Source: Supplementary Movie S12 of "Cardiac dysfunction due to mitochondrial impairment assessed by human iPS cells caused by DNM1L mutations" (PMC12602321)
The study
The authors made iPS cells from two children with different de novo DNM1L missense mutations (the gene encodes Drp1, a protein of mitochondrial division), turned them into cardiomyocytes, and compared their mitochondria, calcium handling and beating with those of cells from a healthy donor.

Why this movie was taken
It is one of 15 movies in the motion analysis, in which three lines (control, patient 1, patient 2) were filmed before and after rising doses of isoproterenol (0.03, 0.1, 0.3, 1.0 µM; 5 min each). The file does not say which line or dose this is. From the numbering it is probably patient 2 (p.Thr586Lys), at 0.03 µM if the movies are ordered by line or 0.3 µM if ordered by dose; this is unsure. Single grey panel, phase contrast, 4× objective, no fluorescent marker. The methods give 10 s recordings at 150 frames/s; no clock is printed and the playback speed is not stated. Scale bar 200 µm.

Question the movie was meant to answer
How do the cells contract and relax, how fast and how often, in this condition?

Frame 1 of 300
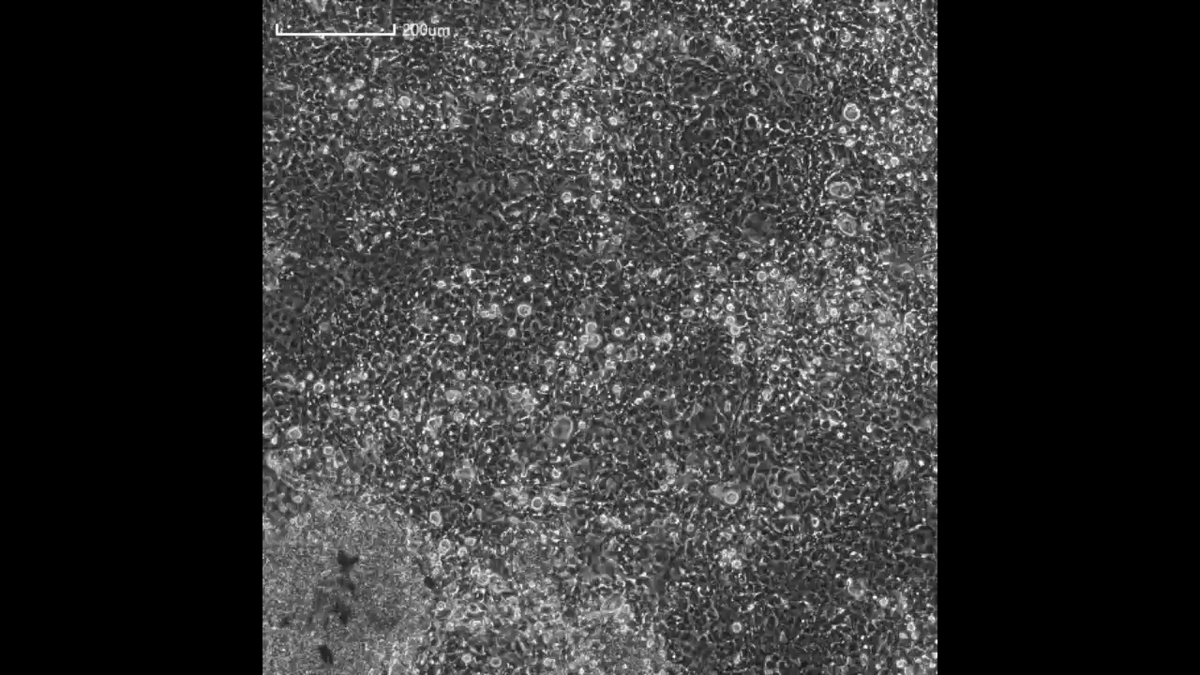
Cardiomyocytes derived from a child's iPS cells (probably patient 2, Drp1 p.Thr586Lys) form a crowded, confluent sheet here, with cell borders meeting almost everywhere, so neighbours can pull on one another and probably share current through gap junctions. In such cells generally, each spontaneous action potential opens L-type calcium channels, the calcium entering releases more from the sarcoplasmic reticulum, and myosin shortens the sarcomeres; SERCA and the sodium-calcium exchanger then clear calcium and the cells relax. Both pumping and cross-bridge cycling consume ATP, which links the beat to mitochondria. Drp1 constricts and divides mitochondria, so a faulty Drp1 could alter energy supply or calcium handling. Isoproterenol tests the reserve: through β-adrenergic receptors, cAMP and PKA, it normally speeds beating, strengthens calcium release and hastens relaxation.

The culture is uneven. Round, phase-bright cells sit scattered over the sheet, probably dead or loosely attached, and one finely granular patch lacks clear cell outlines, perhaps a thicker aggregate or a differently populated area. Sarcomeres and mitochondria are not resolved at this magnification. A single frame cannot show whether the sheet is contracted or at rest; displacement of these cell borders and bright cells in later frames will reveal the beat.

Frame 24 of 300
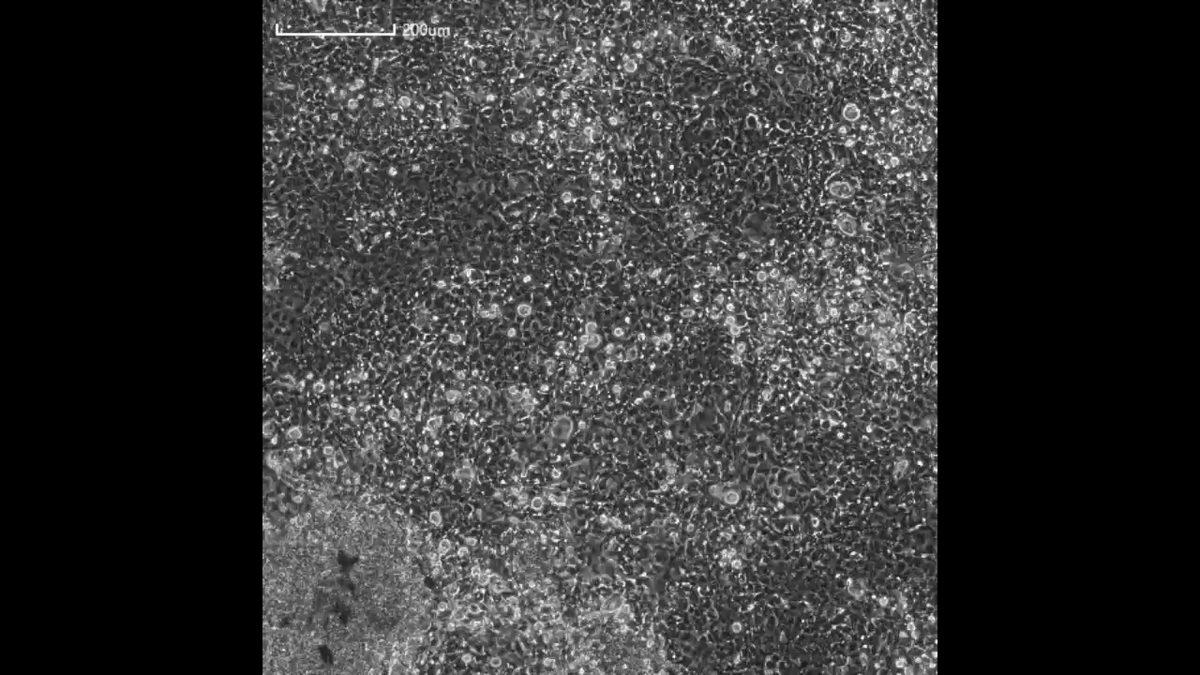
The cardiomyocyte sheet keeps the same shape almost to the end of this interval, then a few small patches begin to shift. By frame 24 about 4% of the sheet has moved by roughly 0.3-0.6 µm, while the large paired bright cells, the scattered round cells and most borders hold. Myosin is probably pulling in these places, as cytosolic calcium rises or has not yet been cleared, but whether the patches are starting a contraction or finishing one cannot be told yet.

The earlier stillness is weak evidence of diastole, because the compressed file barely updates its picture over the first 20 frames and could hide a small movement. The 23 frames would span about 0.15 s at the recording rate of 150 frames/s, or about 0.8 s if the 300 frames cover the whole 10 s. Beat rate, the isoproterenol response and any Drp1-related defect remain open.

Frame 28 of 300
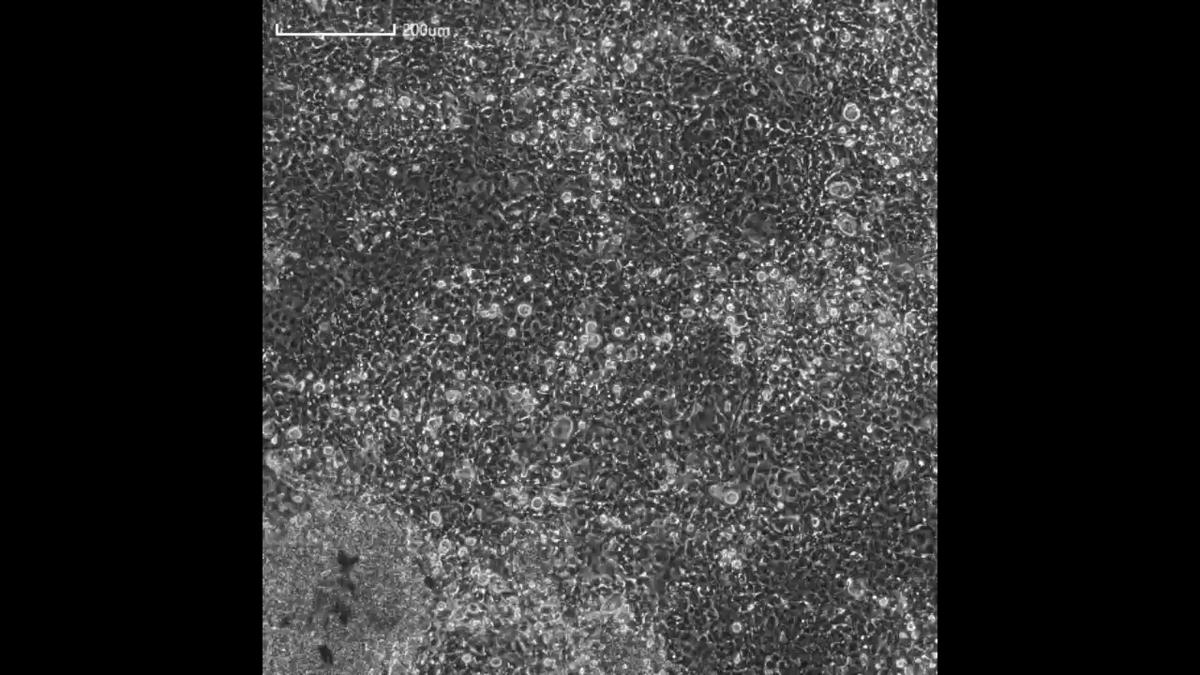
The cardiomyocyte sheet moves here: patches scattered across it shift together, most widely at frame 26, when about a fifth of the sheet is displaced by more than 0.4 µm and the liveliest patches by about 1 µm. By frame 28 only about a tenth is still displaced. Small groups of cells are therefore shortening and pulling their neighbours, then recoiling, as expected when cross-bridges detach while SERCA and the sodium-calcium exchanger lower calcium.

Most borders, including the large bright cells, hardly move. Cells fixed to a stiff dish and to one another can develop much of their force without shortening, but compression also freezes faint movement early in this file, so the patchiness may be partly artificial and the beating area is a minimum. The interval is only about 0.03 s at 150 frames/s, or 0.13 s if the 300 frames cover the full 10 s, so this is at most part of one beat.

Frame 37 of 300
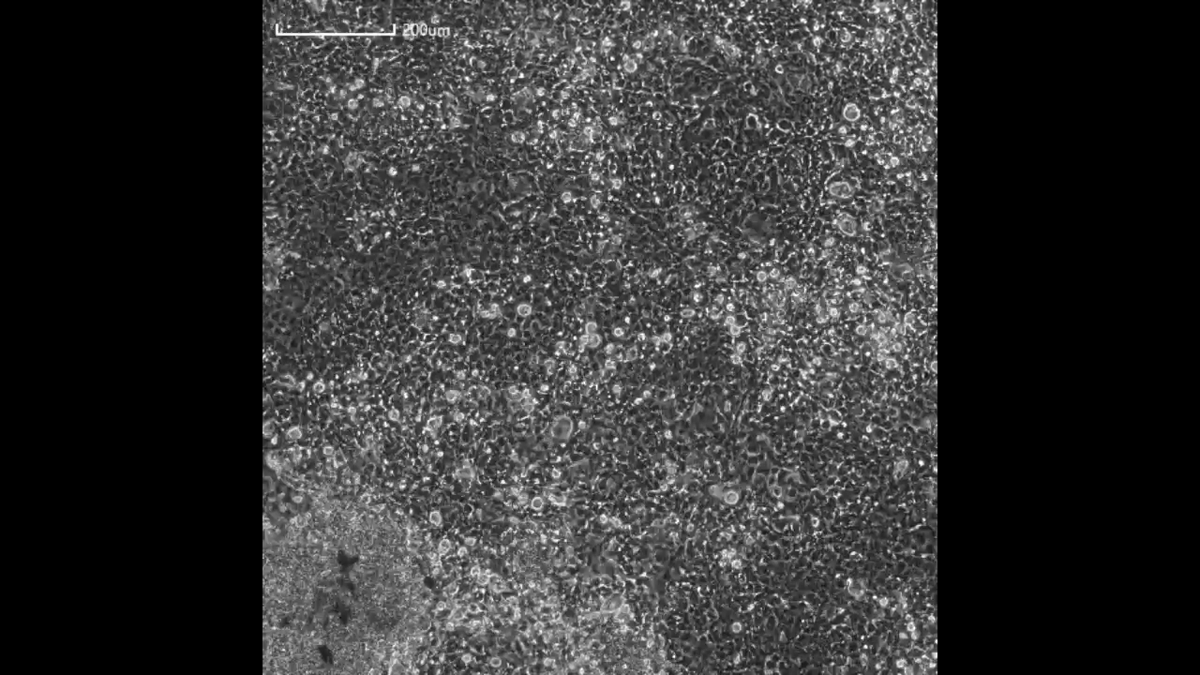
The cardiomyocyte sheet finishes relaxing and then rests. The last displaced patches settle back by about frame 33, and from there to frame 37 the paired bright cells, their neighbours and the surrounding borders lie within about 0.2 µm of their resting places. This is the order expected at the end of a beat: calcium is pumped back into the sarcoplasmic reticulum and out of the cell, cross-bridges let go, and the elastic cells and their attachments restore the starting shape.

The return to rest argues against a fixed contracture in the patches that moved. It says little about the speed of relaxation, because so small a recoil may be smoothed by compression. The interval lasts about 0.06 s at 150 frames/s, or 0.3 s if the 300 frames span 10 s. With only part of one beat seen, rate and any isoproterenol or Drp1 effect cannot be judged yet.

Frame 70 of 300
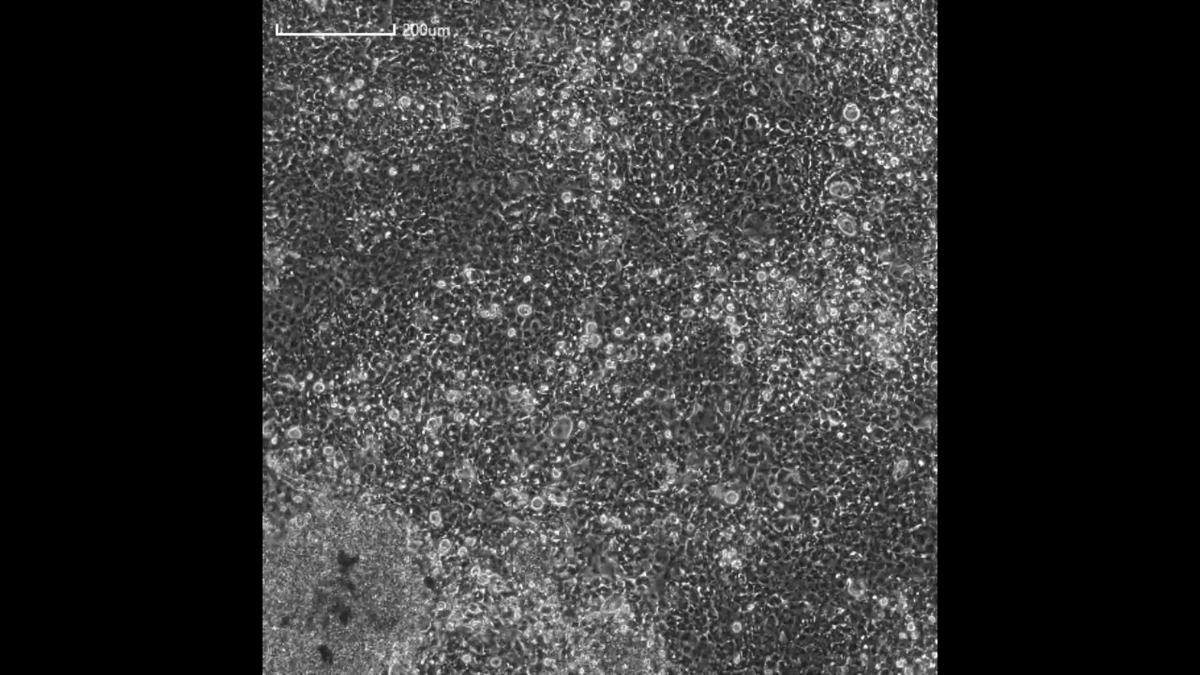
The cardiomyocyte sheet rests until about frame 54 and then gives a full beat. Most of it starts to move within one or two frames, displacement grows until about frame 59, and nearly all of it has returned by frame 64. About three quarters of the sheet takes part, but the movement is small: typically 0.3-0.4 µm, and about 1 µm in the most mobile patches. Near-simultaneous onset across a field about 750 µm wide fits an action potential spreading through gap junctions, with calcium release and cross-bridge pulling close behind.

The cells do not simply shorten and return along one path: many point one way early in the beat and elsewhere late, so regions probably pull in turn. The earlier patchy movement has the directions of this beat's late, relaxing part, so it was very probably the end of a previous beat about 35 frames before. That is about 1.2 s if the 300 frames span 10 s, a likely human rate, but 0.23 s at 150 frames/s, about 255 beats/min. The sheet returns to its resting length, so contracture is unlikely.

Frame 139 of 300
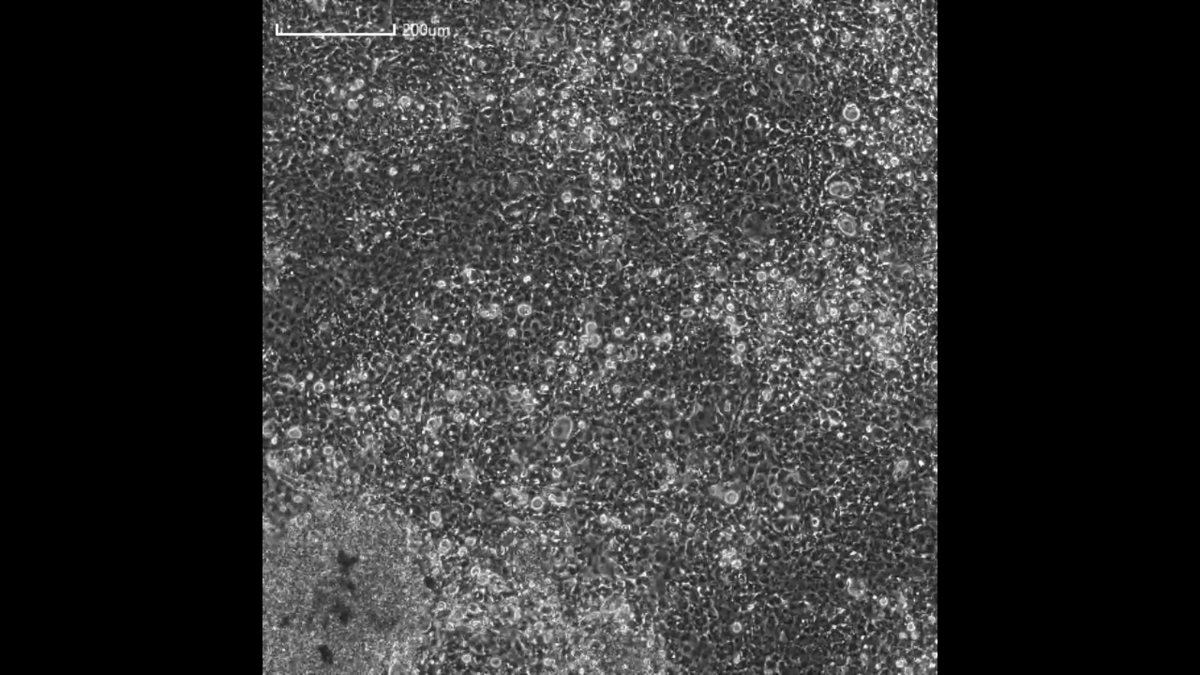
The cardiomyocyte sheet beats twice here, around frames 92-101 and 127-136, and rests in between. Half-contraction comes 37 frames after that of the previous beat and then 35 frames later, so the rhythm is steady at about 50 beats/min if the 300 frames span 10 s. Each beat lasts about 0.3 s on that scale and moves cells by about 0.3-0.4 µm, or up to about 1 µm in the liveliest patches. Steady pacing with nearly simultaneous movement suggests that one pacemaker rhythm drives the whole field.

The same patches move in the same directions at each beat, and regions still swap direction between early and late contraction. This repeated pattern probably reflects lasting differences in strength, timing or anchorage between cell groups, so some shorten while neighbours are stretched. Full return to the same positions, including at frame 139, shows that relaxation is complete before the next beat. That fits adequate calcium clearance and cross-bridge release at this rate, but does not separate a Drp1 effect from isoproterenol's.

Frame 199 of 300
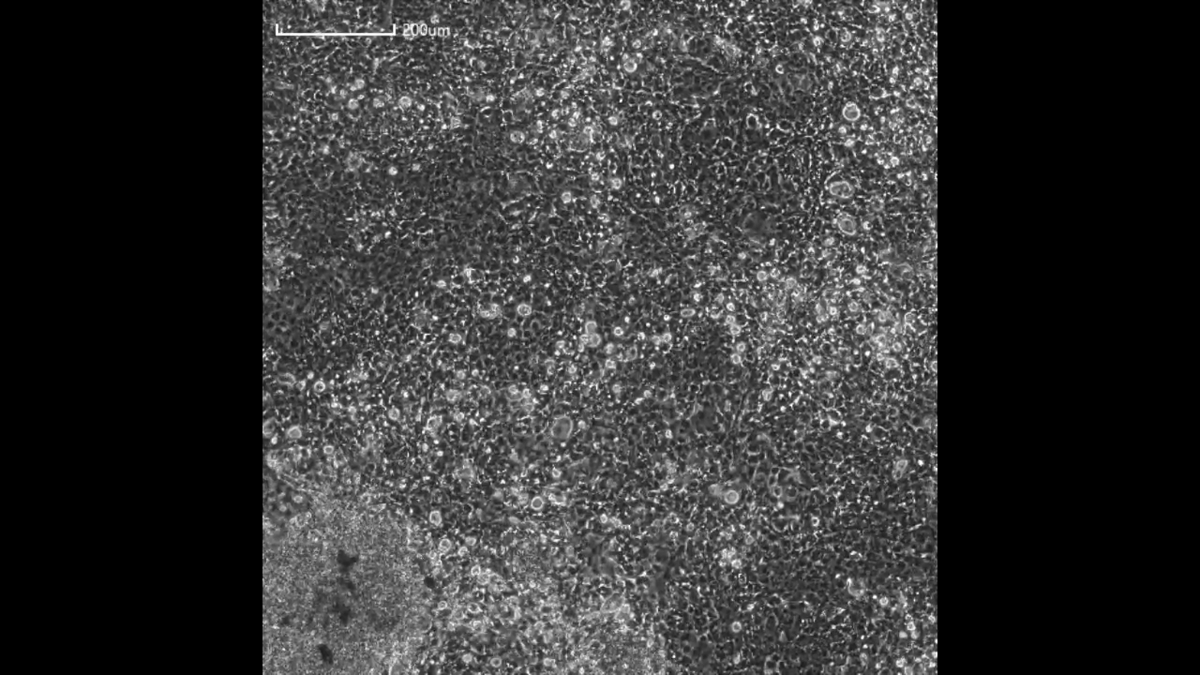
The cardiomyocyte sheet rests, beats once around frames 163-172, rests again, and has just begun the next contraction at frame 199. Half-contraction comes 35.6 frames after that of the previous beat, and then 35.7 frames later, so pacing stays regular at about 50 beats/min on the 10 s scale. Pacemaker depolarisation, calcium release and reloading of the sarcoplasmic reticulum are therefore probably repeating reliably.

The beats also keep their size: the most mobile patches move about 1 µm and most cells about a third of that, in nearly the same pattern as before. The small shifts among the crowded cells at frame 199 are thus contraction, with those cells displaced by about 0.6 µm. Shortening this slight could reflect restraint by the rigid dish, immature myofibrils, weak calcium release or regions pulling against each other; phase contrast cannot separate these. Between beats the borders return to within about 0.2 µm, so no contracture builds up.

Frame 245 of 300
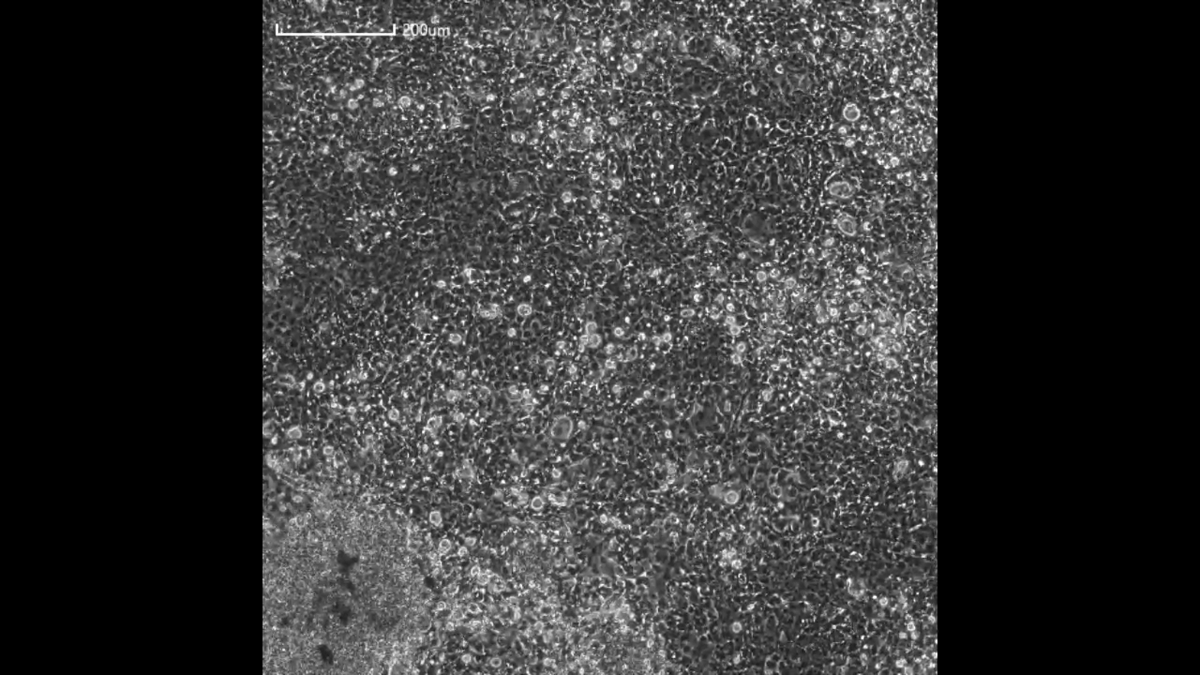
The cardiomyocyte sheet completes one beat, rests, and beats again. The contraction under way at frame 199 peaks near frame 203 and has recoiled by about frame 208. The next rises from frame 234, peaks near 238 and is partly relaxed at 241, and the cells are back at rest by 245. The interval between half-contractions is 35 frames, again about 50 beats/min on the 10 s scale.

Within each beat, visible displacement builds over about 4-5 frames and falls over about 3-4, or very roughly 0.15 s and 0.12 s. Relaxation is thus no slower than contraction at this sampling. In such cells SERCA uptake drives much of the fast relaxation, and isoproterenol speeds it (PMC7511828), so brisk recoil is compatible with β-adrenergic stimulation but does not prove it. Borders return to the same places after each beat, so resting tension is not visibly creeping up, as it might with calcium overload or failing cross-bridge detachment.

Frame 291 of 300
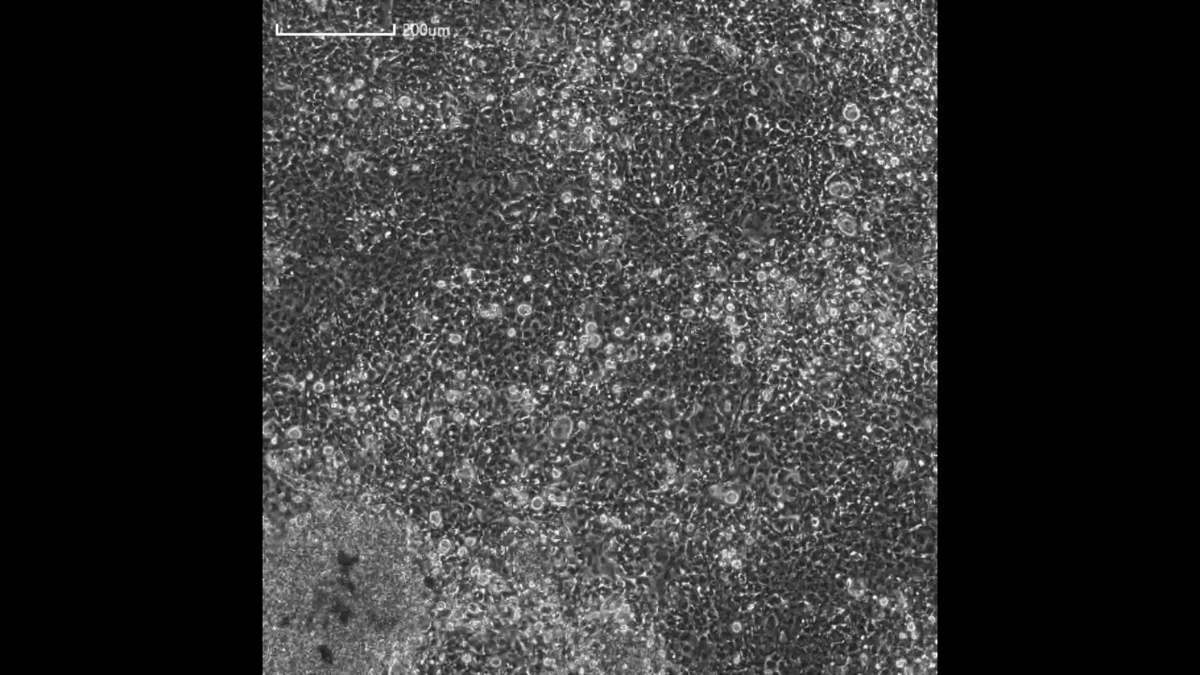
The cardiomyocyte sheet rests, beats once more around frames 270-278, and is at rest again by frame 291. Half-contraction comes 36 frames after that of the previous beat, and the displacement again reaches about 1 µm in the most mobile patches, so neither rate nor size of beating has visibly changed. The abrupt overall change in texture at frame 251 is the video refreshing its picture, since no cell moves with it.

Seven complete beats have now come 35-37 frames apart, with the same regional pattern each time. So stable a rhythm points to one dominant pacemaker region and good coupling, and against early after-contractions or dropped beats in this short recording. It also shows that excitation, calcium release and clearance, and the ATP supply they need, keep pace at about 50 beats/min. This does not test reserve: an effect of Drp1 on energy supply might show only at a faster rate or higher load, and this recording alone cannot separate it from the isoproterenol response.

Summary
The cardiomyocyte sheet beats steadily and weakly throughout. Seven complete beats occupy about frames 55-64, 92-101, 127-136, 163-172, 198-207, 234-242 and 270-278. The patchy movement at frames 24-30 is very probably the end of an eighth: its directions match the late phase of the beat at frame 55, one period away. Its start is hidden because the file hardly updates before frame 20.

The mean period is 35.8 frames: 1.2 s if 300 frames span 10 s, but 0.24 s (about 250 beats/min) at 150 frames/s. The slower scale is far more plausible for human cells. In such cells, an action potential triggers calcium entry and release, myosin shortens the sarcomeres, and SERCA and the exchanger clear calcium. Here borders return to within about 0.2 µm after each beat, so resting length is stable.

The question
The movie answers it mostly. Beating is regular (35-37 frames apart, about 50 per minute on the 10 s scale). Each beat moves the cells for about 9-10 frames (0.3 s), with roughly 0.15 s of contraction and 0.12 s of relaxation; at this frame spacing the speeds are approximate. Typical displacement is only 0.3-0.4 µm, and about 1 µm in the most mobile patches.

Sister movies help with the condition. S11, S13 and S14 show this same field and S10 a different one, so the movies are ordered by line, and this one is the second of its series, probably 0.03 µM. S11, probably before drug, has its last beats about 100 frames apart (18 per minute); here it is 36, in S13 22 (82 per minute) and in S14 25 (about 71 per minute). That fits isoproterenol speeding the pacemaker, with the first dose already acting, though doses are inferred from numbering. The most mobile patches did not move further here than in S11 (about 1.0 against 1.25 µm). S1, probably the untreated control line, beats at nearly the same rate but moves cells about five times further. This agrees with the authors' report of weaker function in patient cells, but one field per line cannot assign it to Drp1.

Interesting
First, most of the field, about 750 µm wide, starts moving within one or two frames (under about 0.07 s) at every beat. This suggests electrical coupling, though active cells could be pulling passive neighbours. The synchrony is fairly certain, its cause is not. Calcium or voltage imaging with gap-junction block would separate them.

Second, within each beat the regions pull in turn. Displacements early and late in the beat are nearly unrelated in direction, about half of the cells moving at both times reverse, and at the peak patches shrink or stretch by about 1.3%. The pattern repeats almost exactly (correlation 0.9 or more), whereas in S1 the cells move out and back along one path. In other human iPS-derived monolayers on rigid plastic, such multiphasic contraction occurs despite identical action potentials, and models attribute it to stronger cells stretching weaker ones (PMC9299844). Uneven calcium release or maturity in this line could thus contribute. Confidence is high for the pattern and low for the cause. Calcium imaging of the same field, and a soft or detached substrate, would test it.

Third, one bright structure among the crowded cells drifts about 4 µm over roughly the first 175 frames while nearby borders hold. A loosely attached round cell may be nudged by successive beats, but its outline also sharpens as it shifts, so compression could contribute. Confidence is low. Tracking it in uncompressed data, with viability and adhesion staining and with beating stopped, would distinguish these.

